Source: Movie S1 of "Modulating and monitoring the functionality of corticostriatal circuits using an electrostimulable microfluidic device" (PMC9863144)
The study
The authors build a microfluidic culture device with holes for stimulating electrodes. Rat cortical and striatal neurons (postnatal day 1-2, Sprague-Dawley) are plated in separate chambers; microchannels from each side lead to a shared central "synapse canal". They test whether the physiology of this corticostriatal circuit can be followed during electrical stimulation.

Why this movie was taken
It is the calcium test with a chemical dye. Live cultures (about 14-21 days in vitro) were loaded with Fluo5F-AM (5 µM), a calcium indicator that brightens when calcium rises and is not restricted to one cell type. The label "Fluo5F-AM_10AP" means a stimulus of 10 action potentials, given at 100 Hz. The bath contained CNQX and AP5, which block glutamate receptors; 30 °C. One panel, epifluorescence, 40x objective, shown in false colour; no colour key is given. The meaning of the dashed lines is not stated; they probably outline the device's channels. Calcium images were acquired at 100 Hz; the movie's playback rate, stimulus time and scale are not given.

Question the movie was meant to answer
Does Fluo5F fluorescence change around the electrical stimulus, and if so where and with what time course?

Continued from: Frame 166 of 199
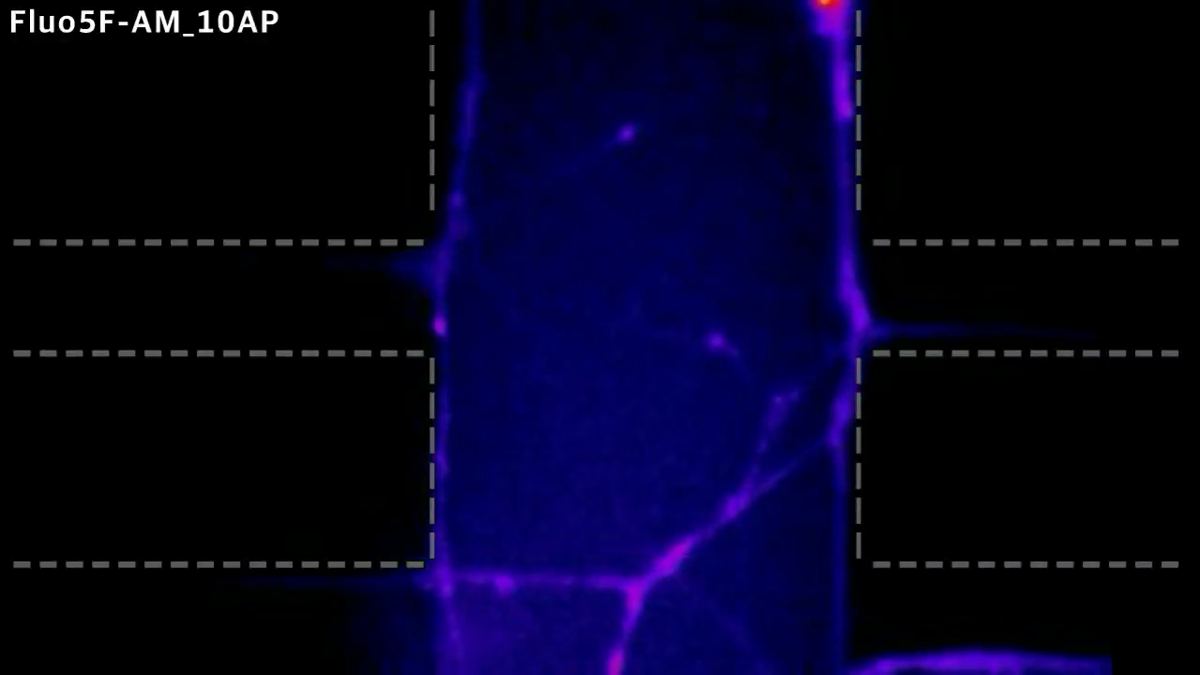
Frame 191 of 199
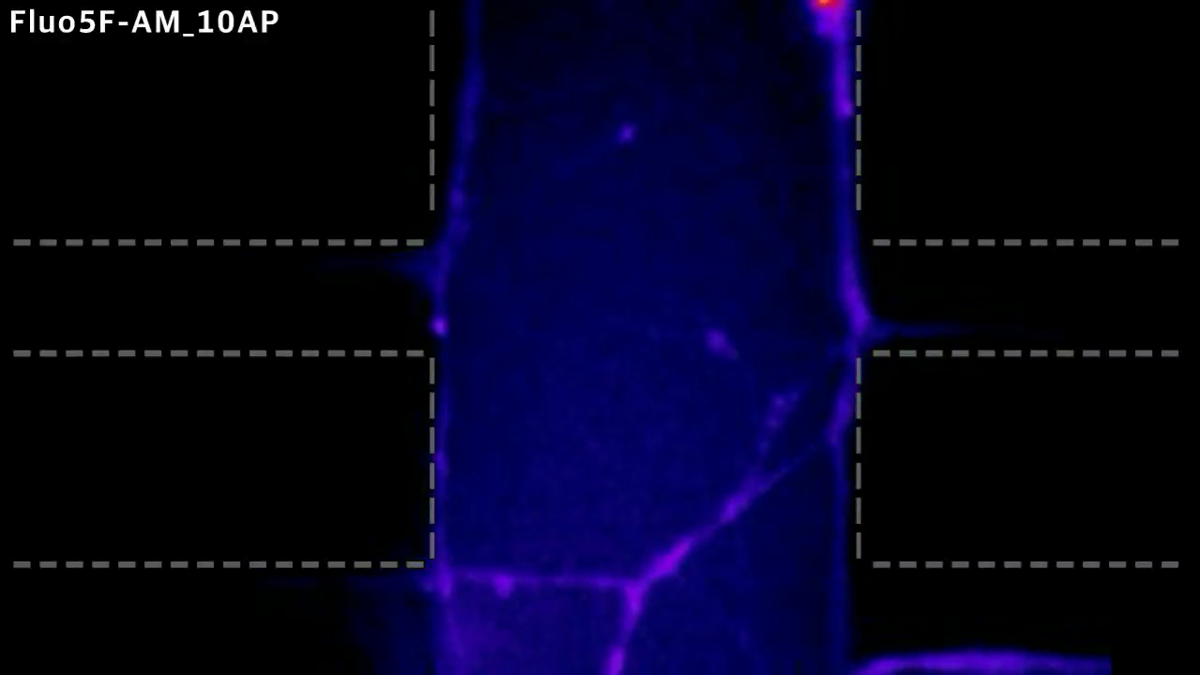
The excited axons have cleared all but about 6% of their calcium rise and are close to rest. Over these 25 frames, Fluo5F falls a little further along the brighter wall bundle and in the fork and trunk of the branched fibre, and the channel fibres on both sides can be followed less far. The thin trail beside the farther varicosity comes and goes, then is almost lost.

The swellings recover least completely. The one below the opposite channel mouth still has roughly twice its resting signal, and the farther mid-canal varicosity also remains well above its own baseline, so resting dye cannot explain all that is left there. The thick, weakly responding process dims slightly, but it had drifted slowly upward before the stimulus, so it is a poor guide to bleaching.

Calcium took about ten frames to build up, then half was gone in another twelve or so and nine tenths in roughly 40 to 60 (0.4 to 0.6 s if each is 10 ms): rapid entry through channels, then extrusion against buffers, with no second rise.

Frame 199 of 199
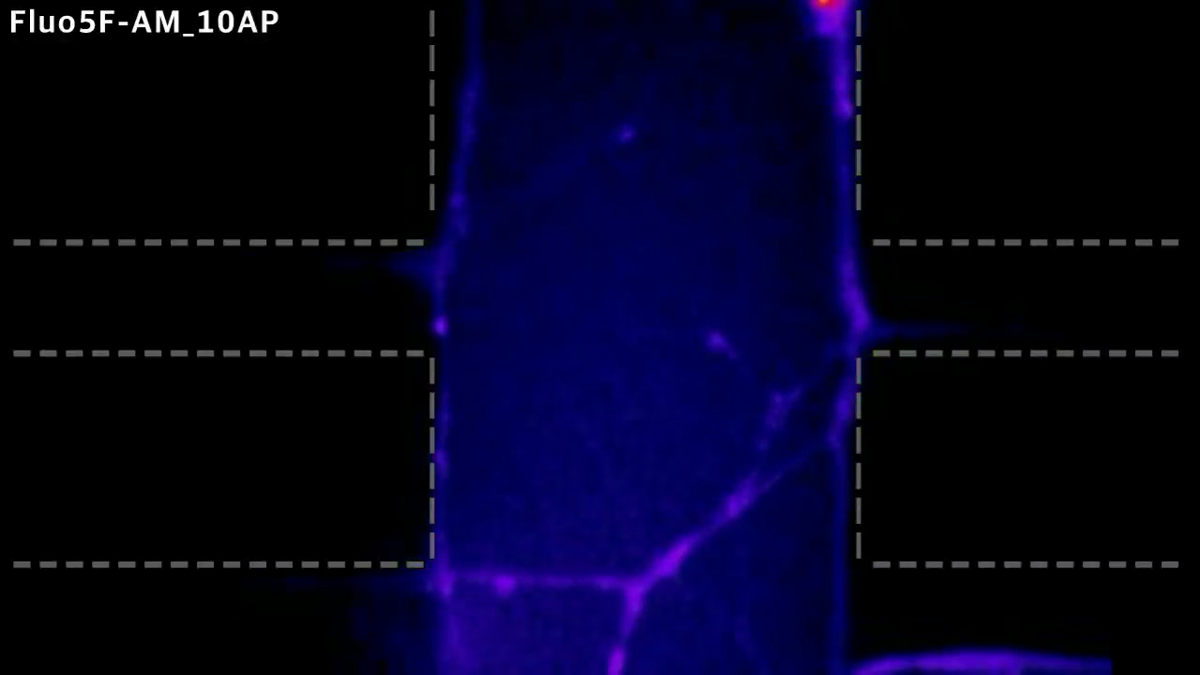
The excited axons end the movie close to rest, but not quite back at it: over these last eight frames Fluo5F changes very little and still sits about 5% of the peak rise above the pre-stimulus level across the wall bundles and the branched fibre. The remainder is larger, around a tenth or a little more, in the swelling below the opposite channel mouth and in the farther varicosity. Bleaching would push the signal the other way, so this probably reports a small residual calcium load, held by buffers or returned slowly by organelles. The thin link between the nearer varicosity and the branch tip comes and goes, as it did before the stimulus, so it no longer indicates raised calcium.

Overall, the train produced one calcium transient, with a near-synchronous onset in axons along both walls, in the channels and across the canal, a brief build-up and a slower decay. With CNQX and AP5 present, this fits direct excitation opening voltage-gated channels, followed by buffered extrusion. It shows that these fibres can be driven and followed optically, but not which are cortical or striatal, nor whether their swellings released transmitter; a cell-type-specific or presynaptically targeted indicator would help with the first, and a release sensor with the second.

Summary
Rat cortical and striatal neurites meet in a shared canal. Spikes open voltage-gated calcium channels along axons and at boutons; buffers, pumps and exchangers then clear the calcium. CNQX and AP5 block most fast excitatory relay, so the response probably reflects directly stimulated axons, although the dye would also report spikes in any dendrites present.

The neurites held a flat baseline through frame 99, with no measurable bleaching in the fibres. A small, uneven rise appeared in frame 100, one frame before the marker, and at frame 101 calcium jumped almost simultaneously in axons along both walls, in the channels and across the canal. Calcium summed in ever smaller steps to a crest at frame 110, then fell in place, with no travelling front and no second rise. Half of the rise was gone by about frame 122, two thirds by 131 and nine tenths by roughly 150 to 170. At the end about 5% remained on average, and more in some swellings.

If each frame is 10 ms, which is unconfirmed, the rise lasted about 0.1 s, matching the train, and the decay had a time constant near 0.16 s followed by a small slower tail.

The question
Yes, Fluo5F fluorescence changes around the stimulus. It rises in wall bundles, the branched fibre, channel fibres, fine crossing axons and several swellings, averaging about five times the resting displayed signal at the peak, while the open canal and a thick process beyond the lower wall barely change. Frames 1–99 give the baseline, 100–101 the onset, 110 the peak, and 111–199 the decay. These proportions are read from a false-colour display without a key, so they describe the time course better than absolute ΔF/F₀.

The movie answers where and in what order clearly, but absolute timing only partly: the playback rate is not given, the marker, lit in frames 101–131, outlasts the rise, and the first calcium appears one frame before it. It cannot assign fibres to cortex or striatum, show transmitter release, or, without a tetrodotoxin (TTX) control, prove that spikes carried the response.

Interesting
1. Swellings differ. The one below the channel mouth opposite the brighter bundle is faint at rest but rises about tenfold above its resting signal, against about fourfold in its shaft. The bead on the canal-crossing branch stands out at rest, yet rises by only about 60% and its shaft overtakes it. The first may be a bouton, the second a dye-rich non-synaptic swelling. Confidence is moderate; test with ΔF/F₀ traces from the raw images and bassoon staining afterwards.

2. Clearance differs too. The farther mid-canal varicosity starts earliest (about 15% of its peak in frame 100) and clears slowest: it keeps half its rise at frame 131, when others keep a third. The strongly responding wall swelling clears at the usual pace but ends at about twice its resting signal. Strong buffering, weak extrusion, partial dye saturation, or the presence or absence of a mitochondrion could contribute; in cultured cortical axons, boutons without mitochondria accumulate more calcium [PMC4948842]. Confidence is moderate for the difference, low for the cause, since this is one trial and focus could shift slightly. Test with repeated trials, a lower-affinity dye, mitochondrial labelling and blockers of mitochondrial uptake.

3. Channel fibres on both sides respond within the same frame. Axons may cross the canal into the opposite channels, or the electrodes may excite both populations. The uneven rise in frame 100 hints at delays of a few milliseconds between fibres, plausible for cortical axons conducting near 0.5 m/s [PMC5561146], but compression could mimic it. The synchrony is clear, its cause unknown. Test by stimulating one chamber with TTX confined to the other, labelling one population, and imaging at kilohertz rates.

